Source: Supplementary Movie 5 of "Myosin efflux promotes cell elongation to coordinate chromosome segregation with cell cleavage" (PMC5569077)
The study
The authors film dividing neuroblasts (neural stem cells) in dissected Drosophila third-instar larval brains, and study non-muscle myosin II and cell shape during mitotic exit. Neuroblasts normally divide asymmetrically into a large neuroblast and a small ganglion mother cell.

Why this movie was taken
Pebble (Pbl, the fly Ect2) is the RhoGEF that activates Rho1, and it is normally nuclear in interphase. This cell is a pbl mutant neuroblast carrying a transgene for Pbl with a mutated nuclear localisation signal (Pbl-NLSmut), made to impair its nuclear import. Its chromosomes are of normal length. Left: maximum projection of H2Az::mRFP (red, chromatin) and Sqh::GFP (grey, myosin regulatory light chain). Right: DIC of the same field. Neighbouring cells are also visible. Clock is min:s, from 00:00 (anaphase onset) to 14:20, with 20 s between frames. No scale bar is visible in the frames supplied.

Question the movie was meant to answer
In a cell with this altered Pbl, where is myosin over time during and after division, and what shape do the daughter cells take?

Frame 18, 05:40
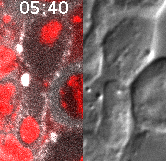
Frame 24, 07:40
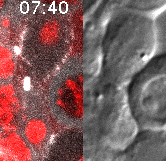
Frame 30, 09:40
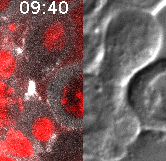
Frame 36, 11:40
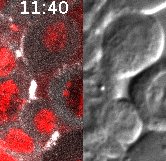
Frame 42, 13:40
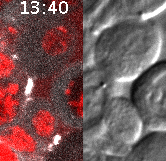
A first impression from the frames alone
Myosin regrows from the furrow remnant as two short arms on the smaller daughter only. Seen: after several minutes as a compact focus, the remnant gains one arm around 08:20 and a second by 09:00-09:20. The pair caps the smaller daughter's furrow-facing end, with no matching arms on the larger daughter, and then retracts to a tail by 11:20-11:40. This begins just after the larger daughter clears its flanks. Inference: the remnant may act as a one-sided Rho1 activation site, or ring myosin may escape into only the daughter still connected to it. Late, one-sided reactivation is not explained by a simple delay in clearing.

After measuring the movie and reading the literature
Myosin flares beside a stretched daughter as it rounds
In one stretched small daughter cell, myosin briefly flares out from the leftover division ring on that daughter's side while the cell shortens and rounds; the likeliest cause is the change of shape, but that cause was not tested.

The cause of this feature could not be tested: the movie has no membrane marker or Rho1 sensor, the remnant is saturated, and there is 1 cell of this genotype. What follows separates what is seen from what is inferred.

Seen: the small daughter (ganglion mother cell, GMC) is stretched after division, as the authors expect when Pebble stays cytoplasmic. The compact remnant then flares on the GMC side. Its lower end widens from at most 10 px (frame 25) to 15-16 px (29-33) and narrows to 6-7 px by frame 39. Side pixels below the remnant rise from 11 to 49, against 0-8 above (frames 25-33). The focus was not inert before, with a right-hand spur in frames 21-23. The authors' bar has the larger daughter still carrying myosin when the arms start, allowing for a one-minute clock offset judged by eye. So the observation holds, but its claimed order does not.

Inferred: the likeliest cause is rounding. DIC shows the GMC going from column to pear to a round cell on a short neck between frames 18 and 36. Shortening begins at frame 24, before the arms, and arm signal follows the rate of shortening (Spearman 0.51). The larger daughter forms no neck. Two results count against this: the arms do not track distance itself (-0.33, p = 0.09), and they peak while distance is nearly flat (50 to 47 px). New recruitment, such as the myosin flashes the authors report in this genotype, therefore remains open, as does tissue movement. I put rounding at 60%. One-sided Rho1 activation and escape of ring myosin are unsupported rather than refuted.

Elsewhere, clear paired arms appear in 0 of 3 other cells filmed late with myosin. The trailing-chromatid wild-type cell of Movie 1 shows a weak, partly two-sided rise as its GMC rounds (33 below vs 16 above at frame 38, 25 vs 25 at 39). Movie 3 shows no sustained one-sided change.

The nearest known result is in the source paper. Fig. 2a shows the lateral ring of a stretched GMC ending beside the remnant at 11-12 min, and Fig. 2d plots ring-adjacent GMC myosin rising as elongation falls. Fig. 6a prints the flare in this very cell without comment; Supplementary Fig. 7 adds only Pbl localisation. What is left is an undescribed one-cell variant. Searches found no description of it, but were shallow. Unsaturated myosin with a membrane marker, scored against GMC elongation across cells, would decide.

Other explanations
1. Local new recruitment, a pulse or 'flash' (about 22%). For: authors report pulses of assembly and disassembly in Pbl-NLSmut cells; spur at f21-23; peak during the flat part of the distance trace. Against: it sits on the forming neck and lasts about 2-3 min; the printed flashes are on other parts of the cortex, briefer. Untested.
2. Neighbouring or glial membrane, or z-movement projecting tilted cortex (about 13%). For: crowded field; a separate focus changes brightness in the same window. Against: arms lie on the DIC shoulders of the GMC and continue into its outline at f31 and f35. No membrane marker, so not excluded.
3. Ring myosin escaping only into the still-connected daughter (about 5%). For: one-sided. Against: nothing shows which side is connected; the authors did not study abscission; saturated core prevents the test.

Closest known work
Nearest, opened: PMC5569077 (source), Fig. 2a, d. Same: late GMC myosin beside the remnant while an elongated GMC shortens, and later clearance in the GMC than in its sister. Differs: trailing chromatids, wild-type Pbl, no discrete paired arms. What is left as new: the paired, one-sided flare in one Pbl-NLSmut cell with normal chromosomes, printed in Fig. 6a but not described.
PMC10238489 (opened, passages): Pbl-B drives myosin efflux; Pbl-A labels furrow, midbody and polar membrane, and is higher on the neuroblast side. No late one-sided arms in the passages read.
PMC5680339, PMC4544045, PMC8600141 (not opened; search abstracts only): early cortical flows, furrow positioning, septin rings beside the mammalian midbody. Leads, not tests.

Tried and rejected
Thresholded nucleus segmentation merged with neighbours; replaced by a local centroid. Left/right sums in a check depend on that failed track and are not used. Core-to-arm transfer dropped because of saturation. Equal-box counts elsewhere: Movie 1 trailing-chromatid 14-15 below vs 8-9 above at f38-39; Movie 3 fluctuates on both sides (2-21 below, 3-19 above), so it is a negative only for sustained one-sidedness. A simple link between arm signal and remnant-to-nucleus distance failed in the main movie (-0.33, p = 0.09). The 'after larger daughter clears' order was rejected on the authors' bar.

